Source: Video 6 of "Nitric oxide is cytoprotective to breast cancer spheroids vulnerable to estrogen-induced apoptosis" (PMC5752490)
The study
The authors grow 3D spheroids from human MCF7 breast cancer cells, either kept without added hormone or pre-treated with 17β-estradiol (E2), in hydrogel microchamber arrays, and test how an NO-releasing compound, DETA/NO, affects them.

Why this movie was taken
It belongs to the collagen invasion assay. Two-day spheroids were embedded in type I rat tail collagen within the array and imaged for 18 h with or without 1 µM DETA/NO. If this is Video 6, the spheroids come from E2-treated cells and NO donor is present. Single panel, apparently bright field, greyscale, with no fluorescent marker. Six frames (about five distinct); no clock is printed and the frame interval is not given. Printed scale bar 0.2 mm.

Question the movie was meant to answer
Do the spheroids' shape and position in the collagen change over the recording, and if so, how?

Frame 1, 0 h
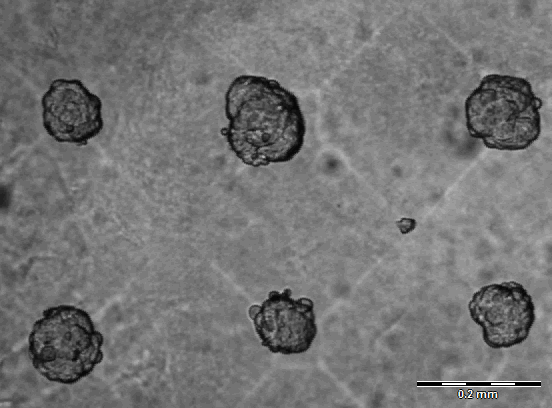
Six small MCF7 tumour spheroids sit in type I collagen, one per microchamber, and the movie asks whether their cells stay together or push into the matrix. MCF7 cells are oestrogen receptor-positive, luminal breast cancer cells that typically hold together through E-cadherin junctions linked to cortical actin and are only weakly invasive. To invade, they would have to loosen or remodel those contacts, grip collagen through integrins, and pull on or degrade the fibres, as single cells or as a cohesive group. Oestradiol, acting through its receptor, can alter growth, adhesion and motility. DETA/NO releases NO slowly over many hours, and NO can act through cGMP signalling or protein S-nitrosylation. Both treatments are probable here, but the frame cannot confirm them.

At the start the spheroids are compact, about 95–145 µm across, with dark, sharply bounded, lobed edges where cells bulge but remain attached. No strands or spindle-shaped cells extend into the collagen. The lower middle spheroid is the least smooth: several rounded cells or large blebs protrude from its margin, probably loosely attached or dying cells rather than invaders, since none is elongated. A roughly 30 µm fragment lies apart, perhaps a small cell clump or debris. Each spheroid's position now is the baseline for detecting movement.

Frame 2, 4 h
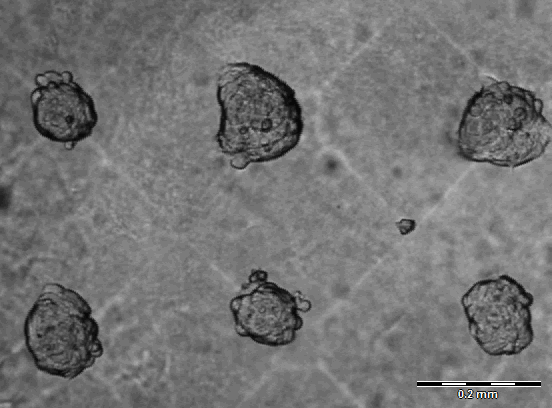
The spheroids have changed shape and moved while staying multicellular, so their cells are probably rearranging and pulling as connected groups. The lower middle spheroid shifts most, by about 35 µm left and up, while the chamber borders and isolated fragment stay put, ruling out simple stage drift. Most of the others shift less, also left and up, but the upper right one moves down, so a uniform settling of the collagen does not explain them all. Local gel deformation remains possible; active traction through integrins and actomyosin is plausible but not shown.

The upper middle spheroid loses its lobed outline and becomes D-shaped, and the lower left one elongates. The upper right spheroid broadens until it reaches the edge of the view, with a thin, pale flank and fine spikes that may be protrusions gripping collagen; a smaller pale cap forms on the lower left one. Outlines of the five fully visible spheroids enlarge by roughly 13–25%. Spreading or flattening fits this better than division over about 4 h.

Rounded pale cells or blebs now line the top of the upper left spheroid, and small clusters of them stand off the lower middle one; the one on its trailing side stays almost in place as the body moves away, suggesting weak attachment or shedding. No separate elongated cells are visible in the matrix.

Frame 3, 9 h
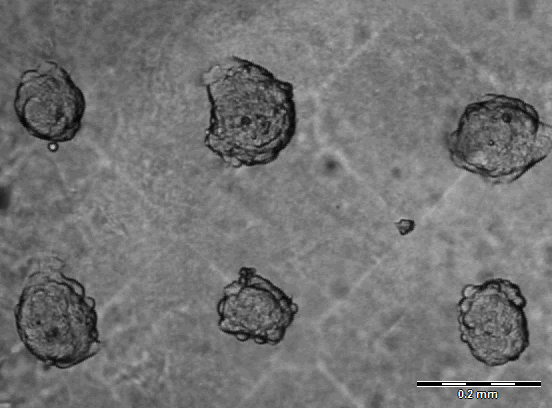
The spheroids spread further at their edges as cohesive groups, and they keep changing position. Thin, pale sheets reach well out from the top of the lower left spheroid, where there was only a small cap, and from the outer side of the upper right one, whose sheet runs out of view; a smaller flap projects from the upper middle one. These are probably flattened cells or broad lamellipodia, pushed out by actin and anchored to collagen through integrins, while cell–cell junctions hold the body together.

The upper left spheroid moves about 25 µm, mostly leftward, and its protruding rounded cells merge into a smoother outline. The others take different directions: the lower middle one goes left by 15–20 µm, the lower left one mainly up, the upper right one down by about 20 µm and the lower right one down and slightly left. One uniform collagen flow therefore explains the movements poorly; local gel deformation remains possible.

Clusters around the lower middle spheroid now travel with it or rejoin its margin, weakening my earlier suggestion of shedding. One small round body, at the margin of the upper left spheroid before, now stands slightly apart from it and has moved left with it. No elongated cell has entered the matrix alone.

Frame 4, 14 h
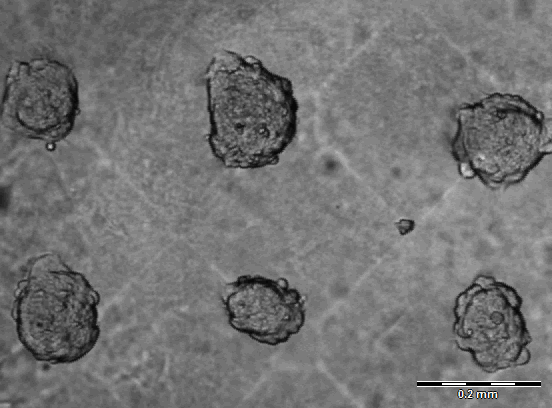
The spheroids keep remodelling as cohesive groups, but their movements now diverge. The lower middle one turns back rightward by roughly 15 µm while the upper left one continues leftward, and the isolated fragment stays fixed. That further weakens a single collagen flow and favours changing local traction, although local gel relaxation could contribute.

The lower middle spheroid draws its stalk-like cluster into a smoother upper margin, supporting rejoining over shedding. Fine spikes now trail on its left side, possibly protrusions or retraction fibres still attached to collagen.

Edge spreading is dynamic: the upper middle spheroid extends its upper flap and straightens its indented flank, and the upper left one gains a broad pale edge, while the lower left one keeps its upper sheet but loses a lower flap. Actin protrusion and actomyosin retraction probably alternate.

The lower right spheroid becomes more lobed, and a bright rounded cell bulges from the upper right one, perhaps dividing, dying or loosely attached. No elongated cell has invaded alone.

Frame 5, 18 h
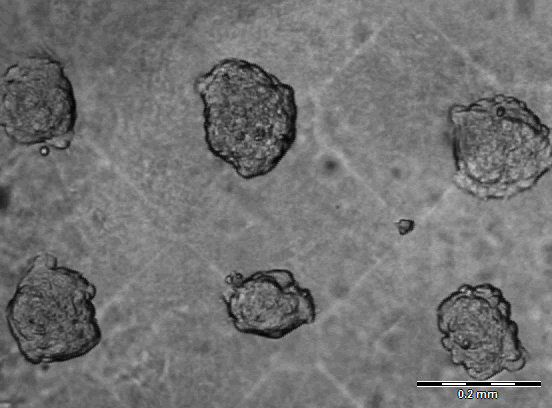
The spheroids finish the recording still reshaping and moving as cohesive groups. Among those still fully in view, the lower right one shifts most, about 20–25 µm left and slightly down, while the lower middle one raises a thin fold at its top and extends a pointed flap to the right; the isolated fragment stays fixed. These differing movements again suggest local traction, though gel deformation remains possible. The upper left spheroid is now partly out of view, so its last shift and full size cannot be judged.

The upper right spheroid gains a broad, pale rim along its lower side, and its bright bulging cell is no longer distinct there. Cells are probably spreading at this edge through actin protrusion and integrin adhesion. Elsewhere, the upper middle spheroid's flap shrinks to a small corner lobe while its lower end tapers, and the lower left sheet narrows to a knob as that spheroid's right flank indents, consistent with actomyosin retraction.

Small rounded bodies again protrude from the lower middle spheroid, so my preference for rejoining over shedding was too strong. No elongated cell enters the collagen alone: the spheroids changed shape and position without visible single-cell invasion. Without a control, none of this can be assigned to NO or oestradiol.

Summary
MCF7 spheroids are held together by cell–cell junctions, probably E-cadherin linked to actin; MCF7 is a weakly invasive, E-cadherin-positive line (PMC2808321). To change shape or travel in collagen, their cells must protrude, grip fibres and contract while those junctions hold. Approximate times are inferred from an 18 h recording.

At 0 h all six spheroids were compact and lobed. By 4 h they had shifted and reshaped: the upper middle one became D-shaped, the lower left one elongated and the upper right one broadened, with the first pale, thin edges. By 9 h these edges had become sheets on several spheroids, probably flattened cells or lamellipodia. From 9 to 18 h the sheets grew, narrowed or disappeared, consistent with alternating protrusion and contraction, while movements diverged and the lower middle spheroid reversed. By 18 h all outlines were larger than at the start. Small rounded bodies stood at or just off the margins of two spheroids, but no elongated cell entered the matrix alone. Traction and junction activity are inferred, since nothing was labelled.

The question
Yes, both shape and position change. Compact, near-round spheroids (0 h) become elongated, angular or fringed by thin sheets (4 to 18 h), and all widen in outline. Net shifts are roughly 20–55 µm in different directions: the upper left spheroid moves mainly left, the lower left one up, the upper right one down, the lower middle one up and left, and the lower right one left and down. Values for the upper left and upper right ones are approximate, because both end partly out of view. The spheroids remain cohesive, without visible single-cell invasion.

The movie answers the descriptive question clearly, by comparing 0 h with 18 h. It answers the mechanism only partly. The background texture, even close to the spheroids, stays in place to within a few micrometres while they move tens, so no gel flow is visible; but that texture, like the fixed fragment and chamber borders, may belong to the underlying array, so active migration is not fully separated from gel movement. The movie cannot show an NO or oestradiol effect without controls. The study's other three collagen movies, also without printed conditions, show spheroids spreading and reshaping too, so these behaviours alone do not identify a treatment.

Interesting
1. The small round body at the margin of the upper left spheroid at 4 h moves leftward with it to 18 h, despite an apparent gap from 9 h. A fine tether or collagen dragged by the spheroid could explain this. Confidence is low to moderate; beads in the gel, fibre imaging and myosin inhibition would test it.

2. The spheroids enlarge in outline: the upper middle, lower middle and lower right ones gain about 40–60% in area, and the lower left goes from about 120 × 125 to 150 × 175 µm. Their interiors also become paler, mostly by 4 h, which suggests a thinner light path and favours flattening or looser packing, though growth could contribute. The enlargement is fairly certain, its cause is not; 3D volume imaging with nuclear counts would separate these.

3. Broad sheets appear on only part of a spheroid's edge and later narrow or vanish, as on the lower left one (9 to 18 h). Cells may be sampling locally adhesive collagen or spreading along a chamber surface. I am moderately confident that this edge activity is real, less so about its cause; confocal imaging of actin, E-cadherin and collagen, with integrin blockade, would test it.

